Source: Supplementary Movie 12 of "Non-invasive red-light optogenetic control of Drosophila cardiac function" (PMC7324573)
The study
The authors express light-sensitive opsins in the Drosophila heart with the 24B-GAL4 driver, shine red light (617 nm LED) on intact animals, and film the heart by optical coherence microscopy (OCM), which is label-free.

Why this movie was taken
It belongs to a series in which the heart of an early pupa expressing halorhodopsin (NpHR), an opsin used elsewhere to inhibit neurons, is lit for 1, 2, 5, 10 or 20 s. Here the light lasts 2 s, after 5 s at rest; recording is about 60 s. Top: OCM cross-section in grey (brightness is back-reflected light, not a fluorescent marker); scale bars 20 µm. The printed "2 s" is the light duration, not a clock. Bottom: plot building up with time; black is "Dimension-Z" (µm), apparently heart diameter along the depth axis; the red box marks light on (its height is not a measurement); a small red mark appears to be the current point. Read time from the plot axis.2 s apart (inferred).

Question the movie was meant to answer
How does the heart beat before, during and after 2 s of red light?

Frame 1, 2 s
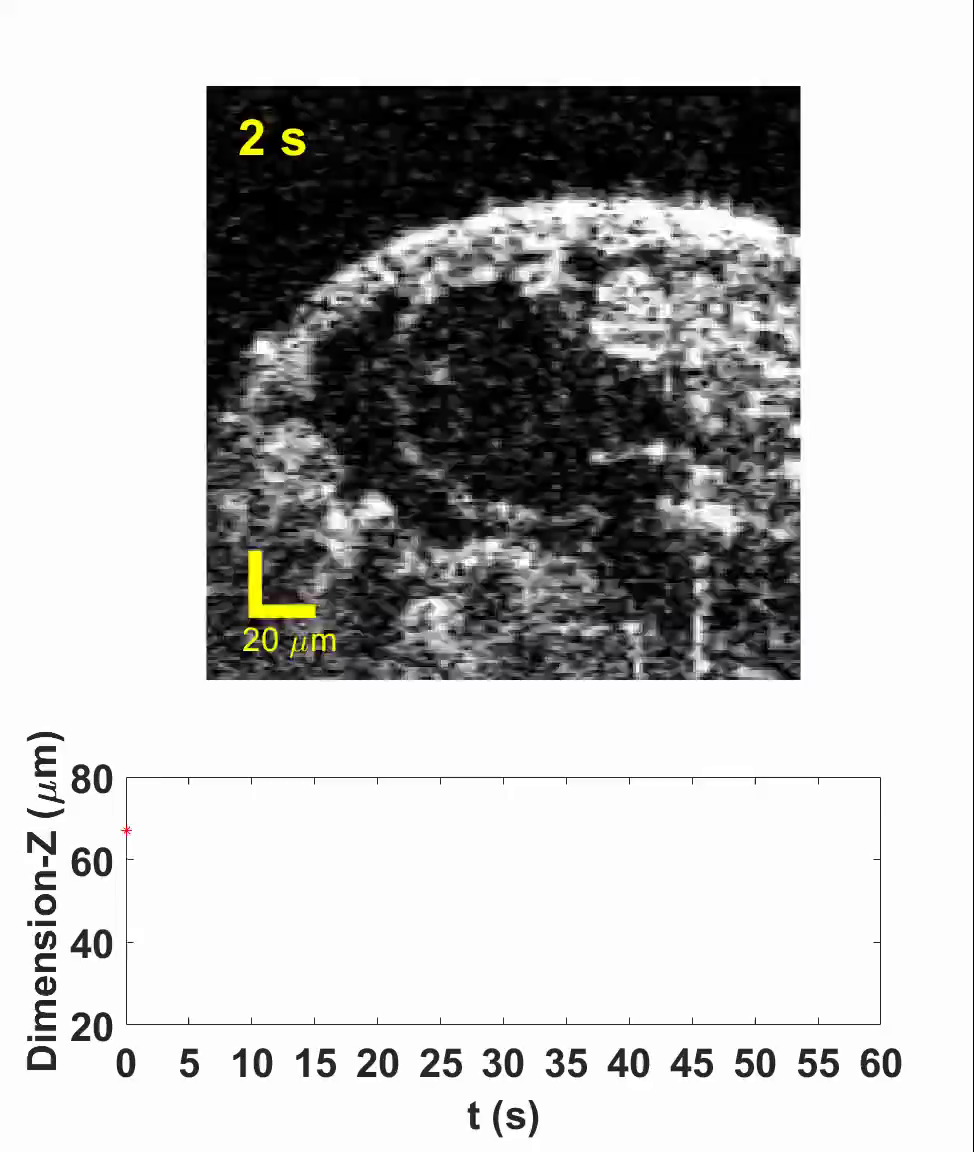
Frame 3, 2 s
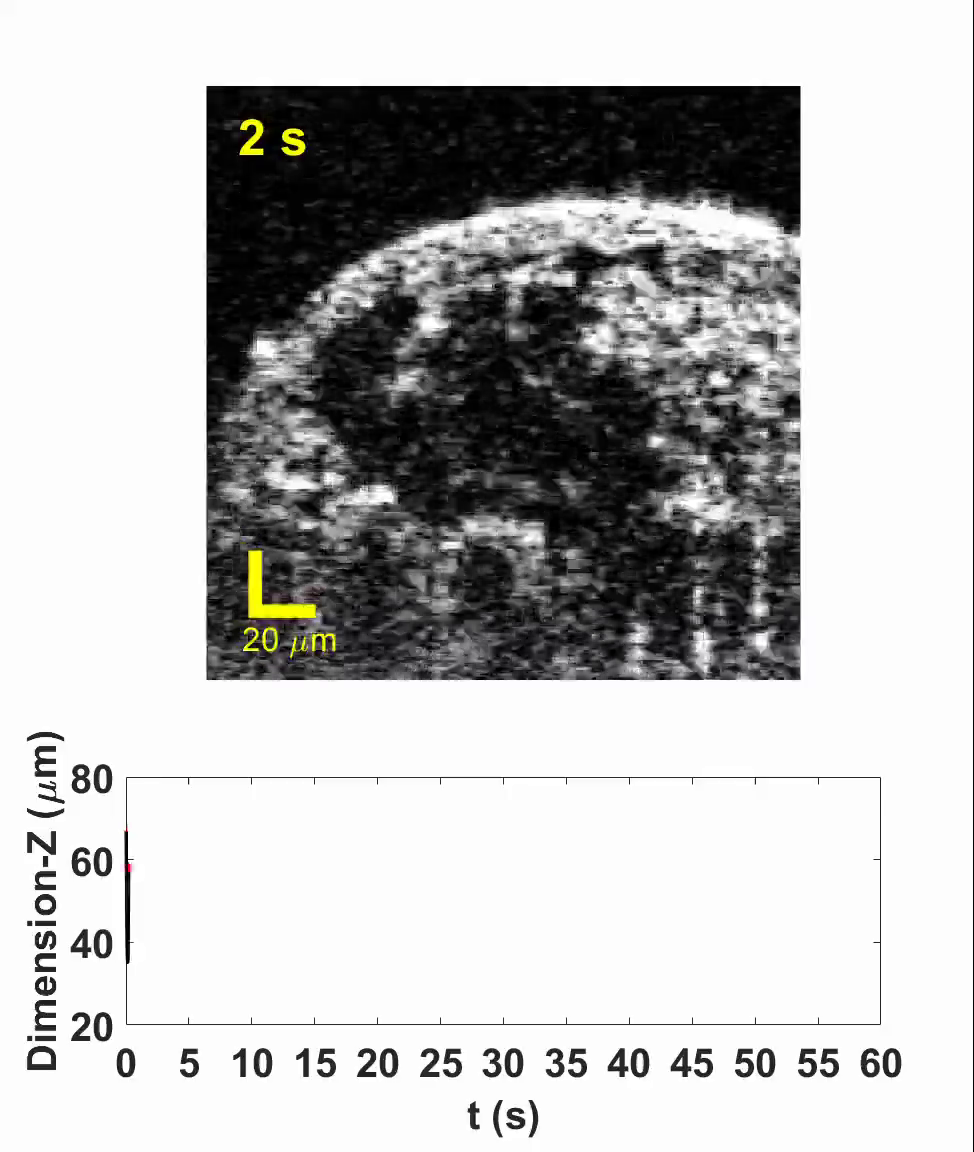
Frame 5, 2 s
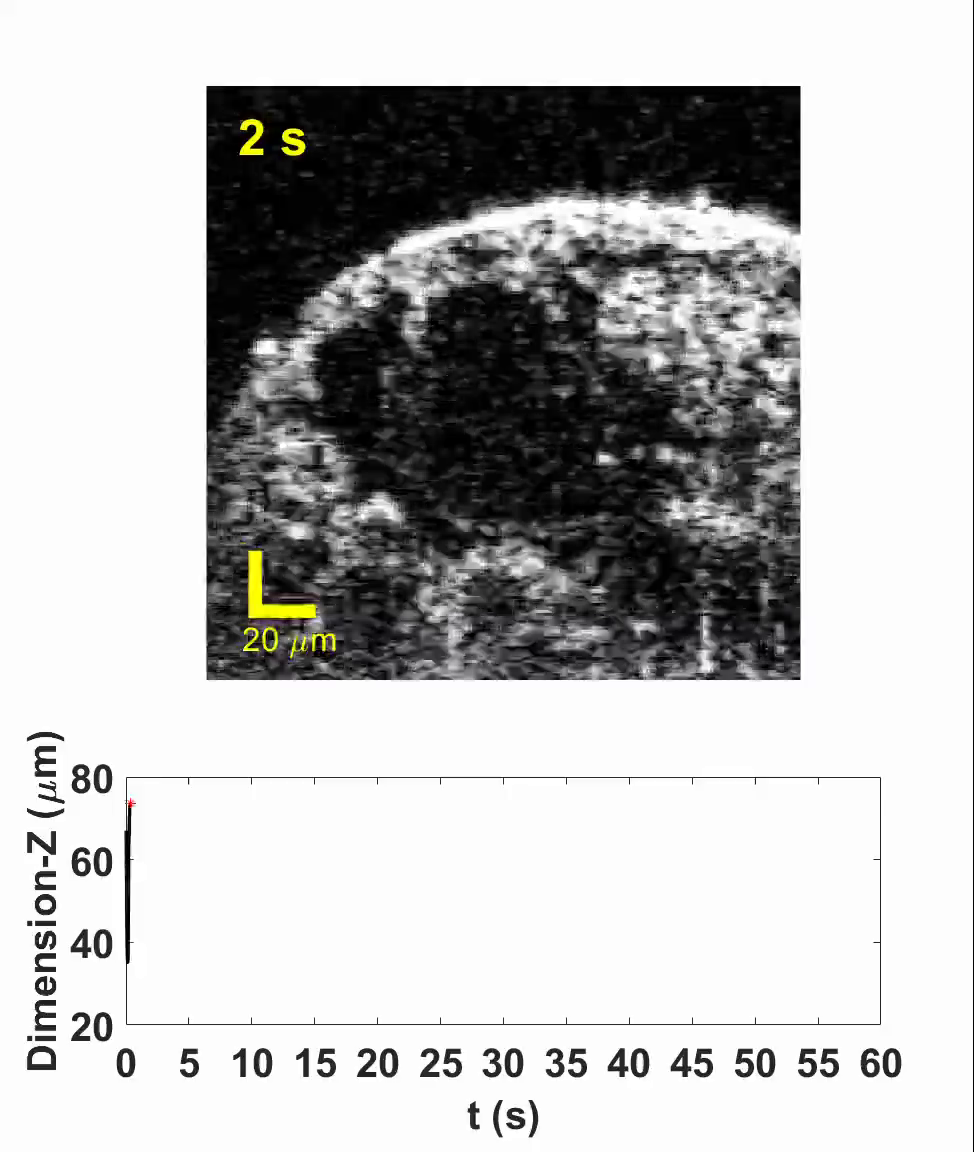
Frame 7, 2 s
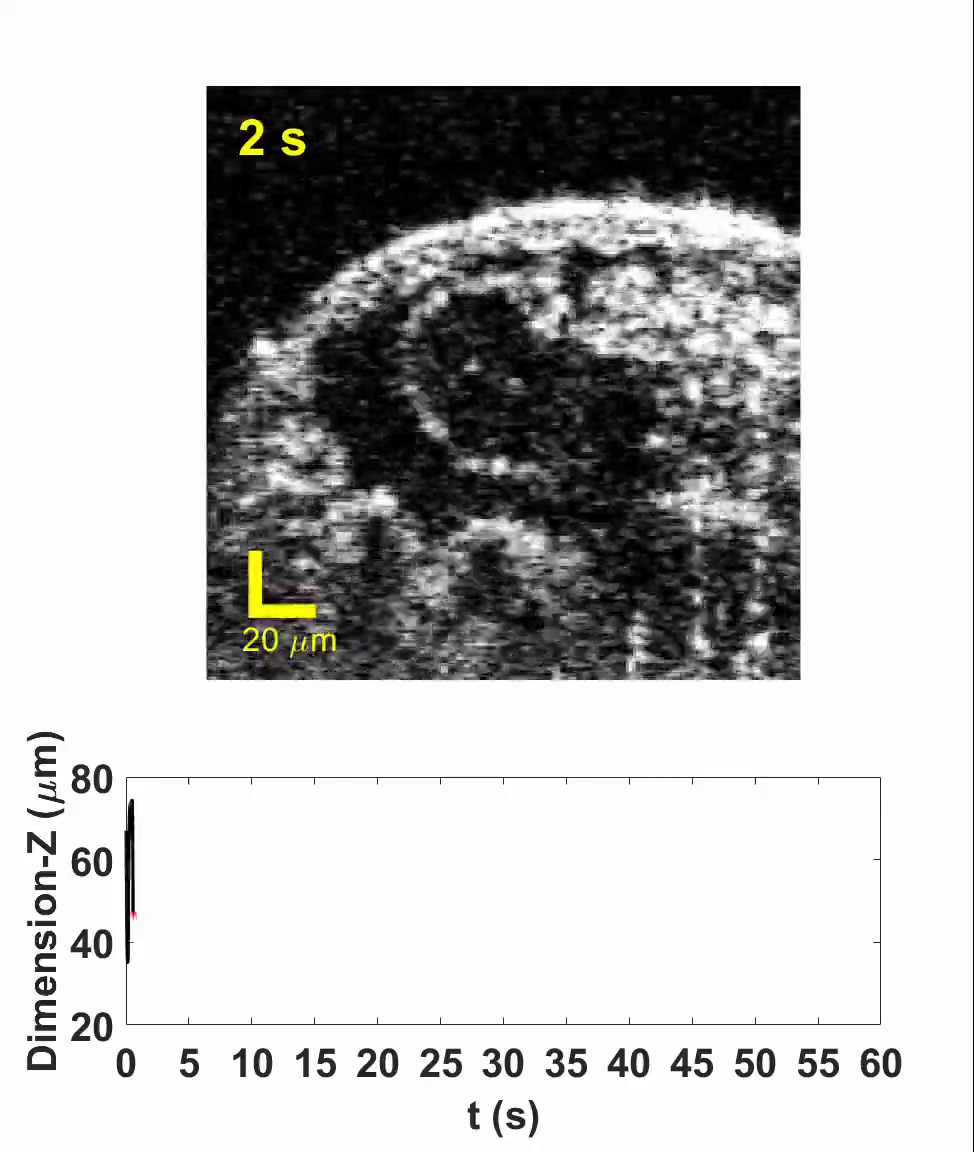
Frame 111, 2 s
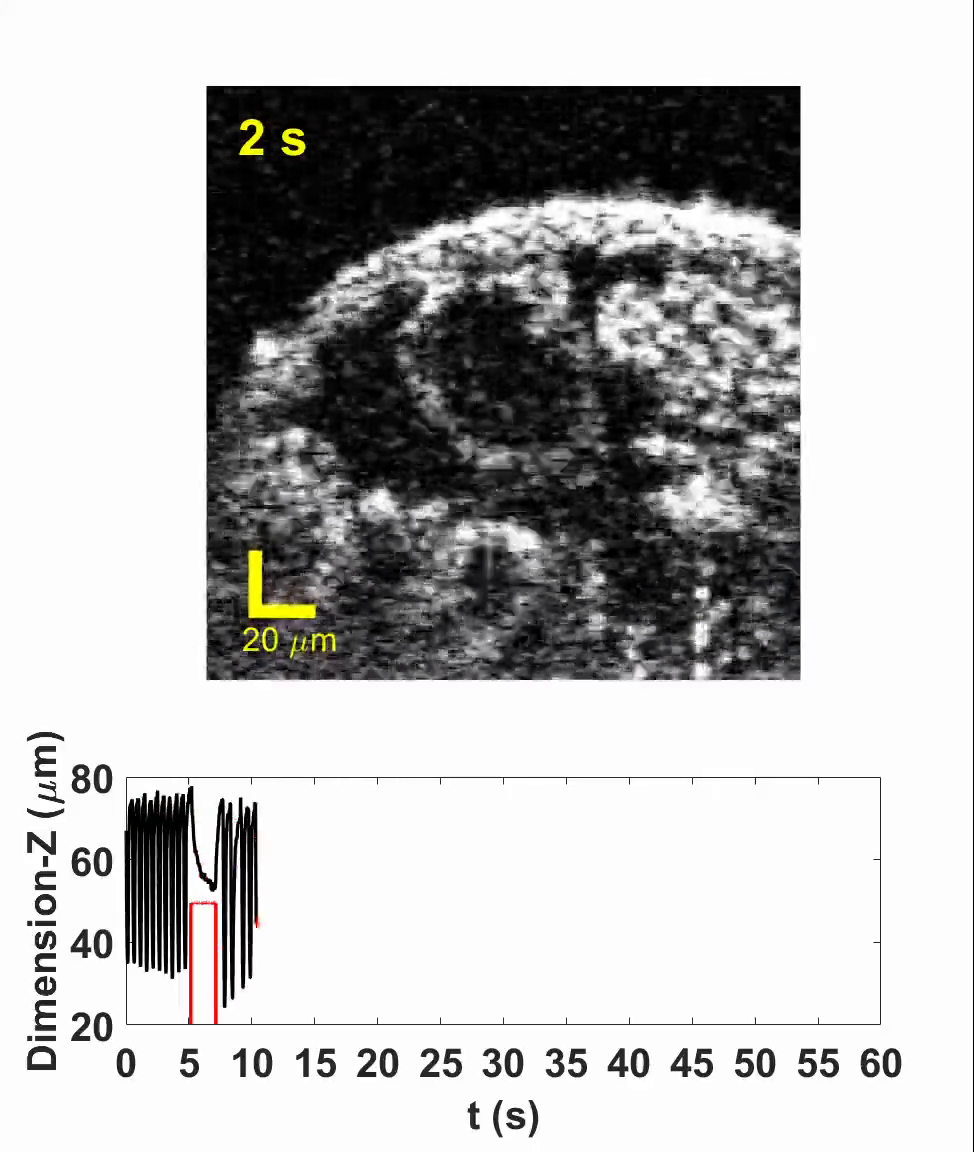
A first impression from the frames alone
The arrested heart does not hold its relaxed width but slowly flattens without contracting. Seen: depth peaks near 77 µm at light onset, then sinks to about 53 µm, quickly at first and then slowly, with no beat. The lit cross-section shows a wide, thin-walled lumen with a lifted floor, unlike the narrow thick ring of a beating heart at a similar or smaller depth. Simple silencing of cardiomyocytes predicts a heart held open. Inference: the open width may depend on active outward pull, for example from alary muscles also expressing NpHR under the broad 24B driver, and the heart sags when that pull is silenced. Alternatives are weak residual cardiomyocyte tone, or draining of the lumen when pumping stops.

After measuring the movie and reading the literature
A light-silenced fly heart sags below full depth
When light silences the heart of a fly pupa, the heart does not stay at its full relaxed depth: its floor rises while its sides stay put or move out, so full opening may need something that the light also switches off or that depends on the heart beating.

The tests that would name a cause cannot be run here: opsin limited to heart or alary muscle, calcium imaging, an opsin-free arrested heart, and several planes at once. One test that could be run, re-dilation before the first beat, failed in the second pupa.

The observation is real. During 2 s of light the heart stops and its depth falls from 77.5 to 53.3 µm, fast and then slowly. The floor rises about 22 µm, the roof stays near the cuticle, the upper left wall moves outward and the cuticle is still.

It does not look like a normal contraction. At matched depth a beating heart is a thick ring drawn in from all sides; the arrested heart is wide. The wall was thinner than in matched beats in 3 of 4 recordings, but not resolved in this movie.

Depth falls below its resting peak in 6 of 6 recordings, which probably come from 2 pupae. In the second pupa depth falls 19% while width grows 12% and area falls 13%; a boxy outline becomes a round cup. So the first reader's flattening holds, with some loss of lumen. In two runs light arrives around a contraction and the heart reopens only to 49-57 µm, so the arrested size is not just leakage from a full tube. Slow progressive sinking is not universal: the 1 s run is level after its drop.

At light-off the heart swells before its first local beat in 5 of 5 recordings of the first pupa. In the second it contracts first. By animal that is 1 of 2.

The leading reading is that an outward pull on the heart floor is lost in the light. Cutting or removing alary muscles is reported to collapse insect hearts. That the pull is muscular, active or alary is untested; the paper does not show opsin in alary muscle.

Loss of circulation is nearly as likely. A dark space opens beside the fat body and closes as beating resumes. It lags the depth loss in 3 of 5 runs, but coincides with it in the 1 and 2 s runs. Low muscle tone is not excluded either.

The paper plots the effect in Fig. 5a and partly in Figs. 4b and 4d but analyses rate only and calls the heart relaxed. My searches found no report of rapid, reversible sagging under optogenetic arrest. That insect hearts need outward support is known, so I score it as a new case of a known kind.

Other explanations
1) Loss of circulation: beats elsewhere overfill this segment, and fluid redistributes when pumping stops. About 38%. For: a dark space opens beside the fat body in light (fraction 0.08 to 0.42 in the 10 s run, 0.10 to 0.44 in the 20 s run), does not open in ordinary systole (0.07, 0.06) and closes as beating resumes; Movie 6 re-expands only after contracting. Against: that space is half open only at 1.5, 2.25 and 3.19 s of light in the 5, 10 and 20 s runs, after depth has mostly fallen (3 of 5). In the 1 and 2 s runs it opens with the sag, at 0.38 s, so order does not separate them (2 of 5). An unseen beat elsewhere could cause the pre-beat filling.
2) Residual or light-induced cardiomyocyte tone. About 15%. Against: widening in Movie 6, upper left wall outward in main, thin wall in 3 of 4. The area loss (-13% in Movie 6) and the unresolved main wall leave low tone possible.
3) Drift, focus, tracking or light heating. About 3%. Against: cuticle still, floor visible in raw images, two pupae.
Other: about 2%.

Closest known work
Nearest: PMC10822924 (opened, passages), alary-muscle review: severing, Pericardin loss or targeted larval loss collapses the heart; elastic vs contractile role unresolved. Same: less outward support, smaller heart. New here: a reversible loss of depth within seconds during optogenetic arrest in intact pupae, cause unproven.
PMC6789470 (opened, passages): same UAS-eNpHR-YFP stock and 24B driver in larvae; hyperpolarises body-wall and cardiac muscle and stops the heart. Differs: passages read concern rate, not size.
PMC5362267 (opened, passages): adult heart; occasional pauses at end-diastolic diameter. Differs: no optogenetic arrest, no sag described.
PMC4068974 (abstract only): alary attachment mutants.
PMC7324573 (opened): the source.

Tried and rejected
Automatic contours for the five-run series leaked into the pericardial space or missed the floor, so no area from them is used; Movie 6 contours fitted the visible wall in the frames shown and are used. Beat folding at 0-5 s hit its search limit. Markers near 49.5 µm, and near 0 in the 1 s movie, are red-line misreads. A check ended in an error after its trace output; the failed part was rerun in a check. The resting floor in the 20 s movie merges with the gut echo and is not quoted. Claims dropped: that re-dilation before the first beat is general, and that the order of events excludes redistribution.

